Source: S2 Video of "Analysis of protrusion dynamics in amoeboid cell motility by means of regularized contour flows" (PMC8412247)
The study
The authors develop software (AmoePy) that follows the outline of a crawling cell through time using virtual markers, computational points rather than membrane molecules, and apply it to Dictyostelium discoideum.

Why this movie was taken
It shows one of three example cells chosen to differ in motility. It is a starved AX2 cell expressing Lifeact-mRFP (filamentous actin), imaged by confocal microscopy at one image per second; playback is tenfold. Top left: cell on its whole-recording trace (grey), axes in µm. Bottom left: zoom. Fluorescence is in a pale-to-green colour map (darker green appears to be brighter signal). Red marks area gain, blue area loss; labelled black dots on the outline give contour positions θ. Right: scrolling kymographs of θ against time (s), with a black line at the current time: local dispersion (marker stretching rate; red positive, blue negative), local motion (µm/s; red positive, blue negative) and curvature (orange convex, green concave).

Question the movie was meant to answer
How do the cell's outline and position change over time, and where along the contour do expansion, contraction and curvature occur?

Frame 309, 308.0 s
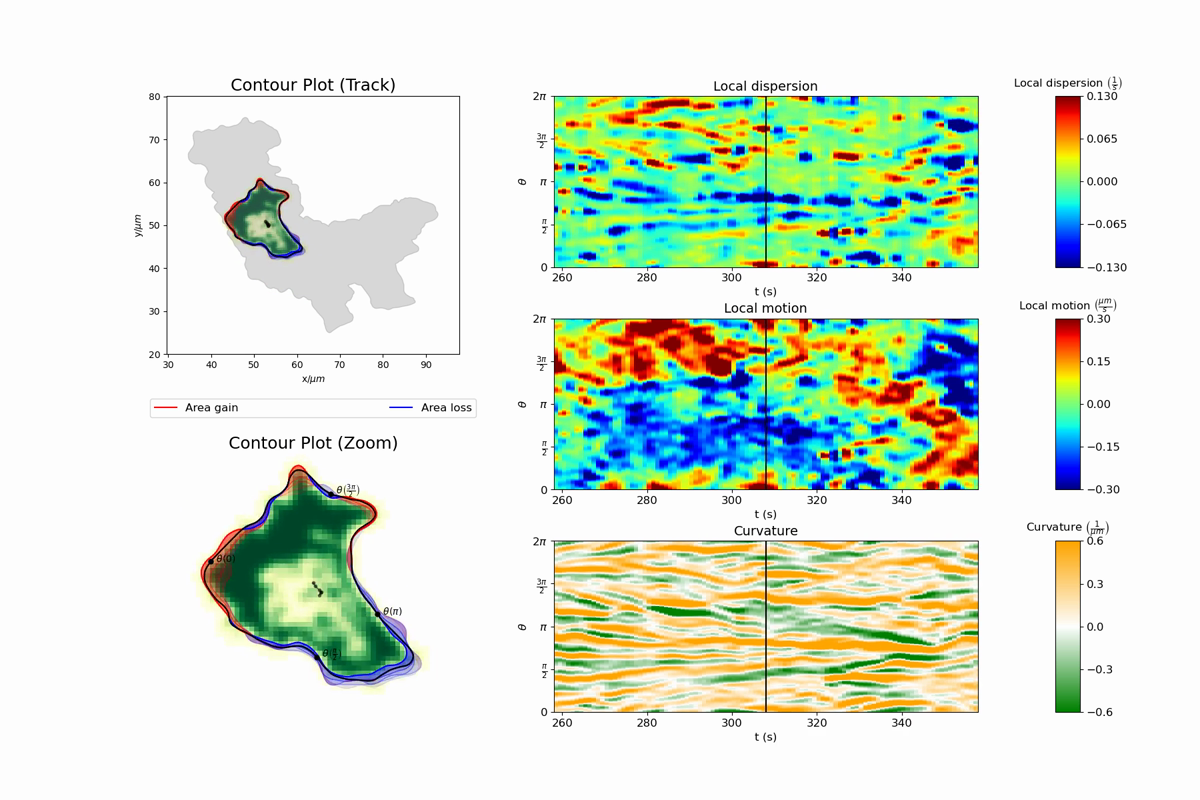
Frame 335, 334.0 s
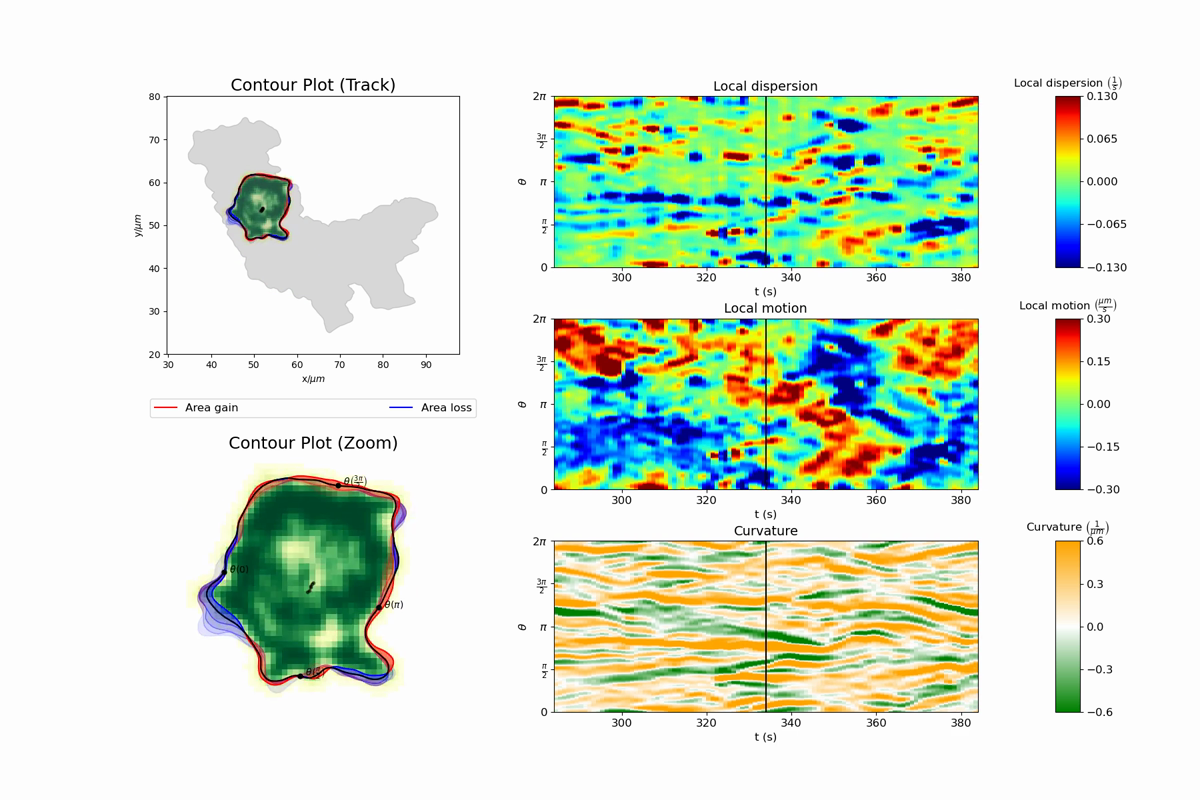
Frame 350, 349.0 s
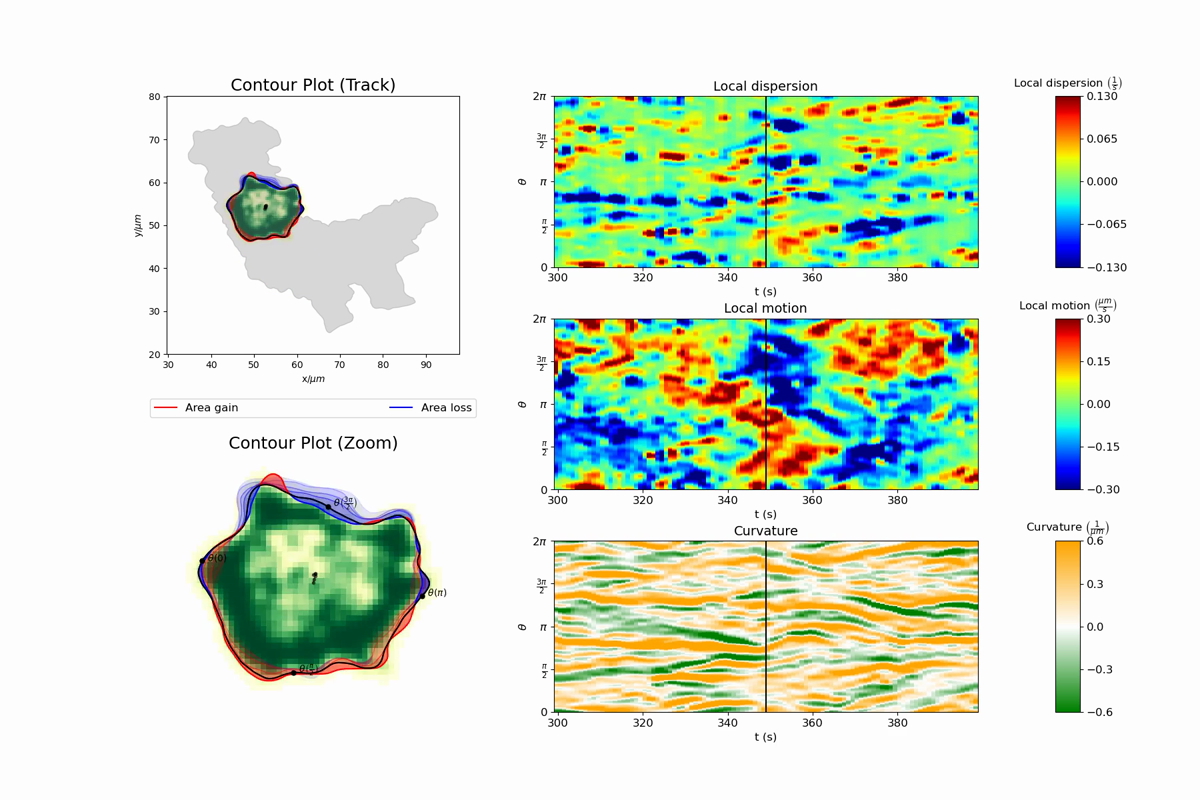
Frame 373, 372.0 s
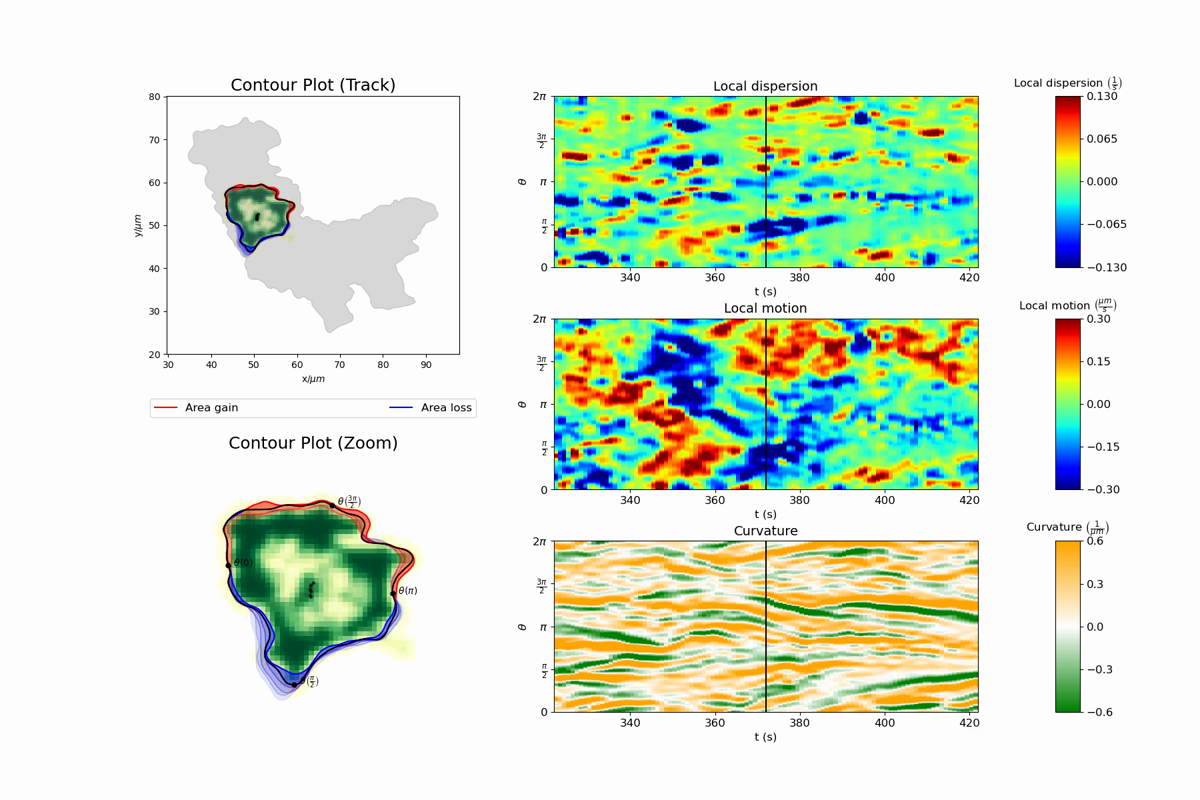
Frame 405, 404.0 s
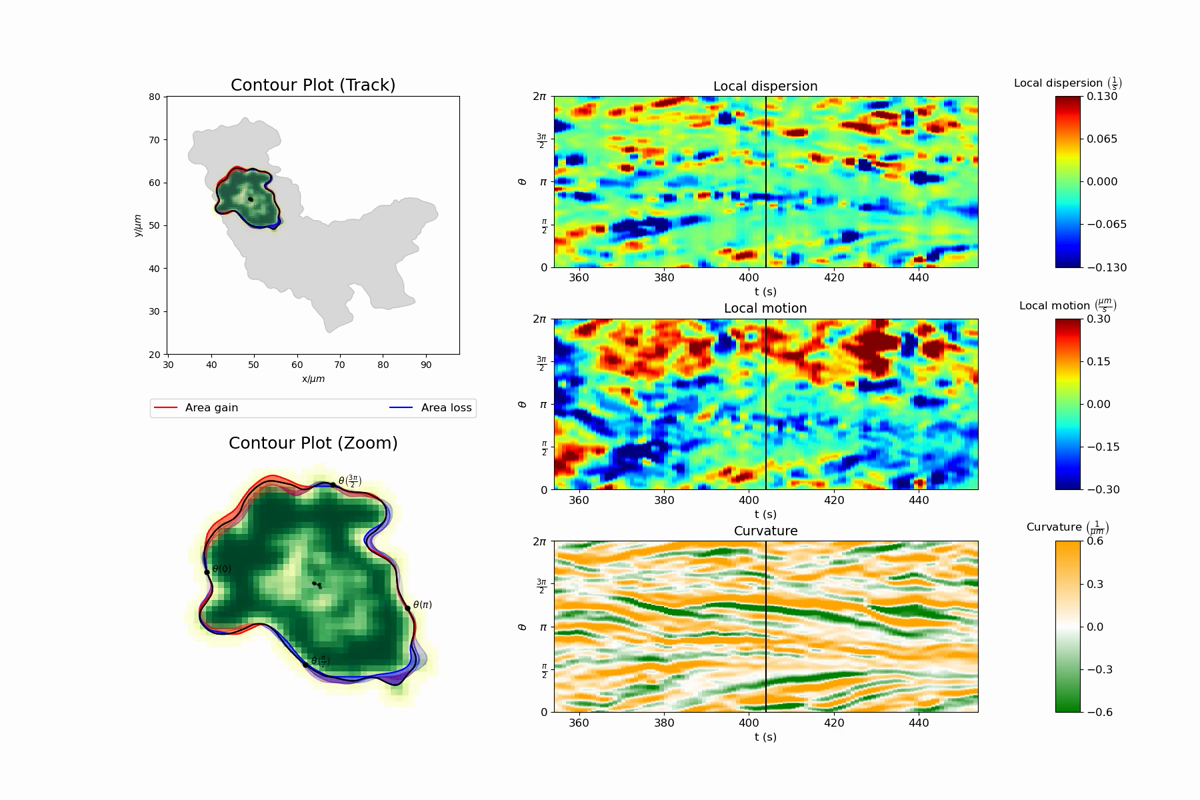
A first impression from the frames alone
The brief reversal may be one full circuit of a protrusion-retraction wave around the cell, not a loss and return of front memory. Seen: gain passes 3π/2, reaches the flank near π by about 340 s and the former rear near π/2 by about 350-355 s. It is at the corner between 3π/2 and 2π by about 360 s and across 3π/2 again by about 368 s. Retraction follows in the same sense: θ = 0 at about 330 s, 3π/2 at about 347 s, then π, and π/2 by about 366 s. Both sequences imply a circuit of roughly 40-50 s. Inference: the front may return because a travelling excitation closed its loop, with a refractory or contractile zone behind it. The summary had attributed the return to memory. A separate gain between 0 and π/2 from about 346 s is a weakness: it could be a second, independent site. Established: cortical actin and signalling waves occur in Dictyostelium, but neither signalling nor myosin is labelled here.

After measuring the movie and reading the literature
Amoeba's brief reversal: wave circuit not shown
In one crawling amoeba, a brief reversal looked like a push-and-pull wave circling the whole edge, but only the right flank clearly carries a travelling wave: a second protrusion starts separately at the old rear, the left side does not close the loop, and other timing measures conflict.

Tests that could not be run come first: no signalling, Ras or myosin label exists, so cause is untested, and this is one event in one cell. Some timing tests also came out against my reading.

The cell was crawling upwards, briefly moved down, then resumed. The first reader proposed that a protrusion-retraction wave ran right round it. Part of this is real. In the rebuilt kymograph, expansion moves clockwise down the right flank between about 324 and 348 s. Net edge motion turns one clockwise cycle in both marker coordinates (-0.98) and independently traced lab outlines (-1.01), and the centroid makes a small loop.

A rotating net direction need not be a circulating wave. More than half of the turn happens in ten seconds, when net motion is near its weakest. With no amplitude rule, such turns occur in all three movies and in most surrogates; with one, only this event remains. By a post-hoc rule, this cell reversed three times and only this one returned.

Locally, a second expansion starts at the lower left at 342-343 s and moves opposite to the right-hand band to meet it. The left edge is not expanding at 350-362 s while the new front starts at the top-left corner, and that restart runs counterclockwise. Retraction starts at the old front and spreads down both flanks: loss onset prefers a mirror sweep in 10 of 12 settings. Against this, gain onset prefers a clockwise loop in 11 of 12 and gain end in 8 of 12, and two of four Fourier modes favour clockwise. I think the gain fits mix the first expansion with the separate restart, but that is inference.

The Lifeact asymmetry points up, vanishes, points down, weakens, and points up again, rather than following the edge round. The display is partly saturated, so this is supporting evidence only.

I favour an aborted reversal (about 65%) over a full circuit (about 20%). Competing pseudopods and memory are inferred; the return resembles a published 20 s position memory.

The paper plots this cell in Fig 6, S11 and S13 pages 10-11 without discussing the event in the passages read, and describes rotating waves in killifish cells. Rotation and lateral pseudopod propagation are established in Dictyostelium. What is left as new is one short instance.

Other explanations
Full travelling circuit (about 20%). For: one-cycle dipole turn in two reconstructions, right-flank band, gain-order fits above; clean turns are uncommon in surrogates (P 0.023 at a post-hoc amplitude cut of 0.05, 0.165 at 0.03). Against: broken left link, simultaneous second site, counterclockwise restart, loss-onset V, non-circulating Lifeact dipole. Edge curvature or a weak gap could hide a continuing signal wave, which only a Ras/PIP3 reporter could show.
Chance wandering of net direction (about 10%): without an amplitude rule, 0.92 of surrogates for S2 contain such a turn.
Artefact (about 5%): unlikely because lab outlines reproduce the pattern without marker coordinates, but they come from the same rendered movie.
Positional memory as cause of the return is compatible with the best explanation, not exclusive. Return interval (top gain ends about 335 s, restarts 358-365 s) resembles the ~20 s memory in PMC7877599; one event cannot test it.

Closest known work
Nearest opened: PMC2581918 (passages): Dictyostelium shape changes in elongation, rotation (lateral propagation of pseudopodia) and oscillation, same species and frame interval; periods 2.5-3.5 min and repeated. What remains new here is only one ~50 s event, with a travelling band on one flank and an unclosed left side.
PMC7877599 (passages): ~20 s position memory and longer polarity memory; consecutive pseudopods of unpolarised cells can be as far as 180° apart; no contour-wave analysis.
PMC3305346 (passages): curvature waves from front to back, usually along alternating sides; curvature rather than gain/loss in a reversal, and alternating sides rather than both at once.
PMC8412247 (source, opened): circular waves in killifish cells with the same software.
PMC6413885, PMC6432713 (not opened; abstract openings only): cortical wave networks and spontaneous Ras excitation.

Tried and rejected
The first submission gave the gain-end fit as support for the V; the threshold sweep shows it holds only at low thresholds and gain onset points the other way, so I lowered the best explanation from 80% to 65% and raised the full circuit from 10% to 20%. The synthetic control (rotation called in 28 of 30) tested loss onset only and shows sensitivity to rotation, not specificity for the V. Two first Lifeact segmentations failed (none; a check: 110 missing) and were replaced (23 missing, none at 320-385 s). Directional Fourier power was mixed (+0.61, 0.00, +0.55, -0.84, modes 1-4, positive = clockwise): two modes favour clockwise. S3 outlines were unreliable (134 bad frames), so its kymograph was used.

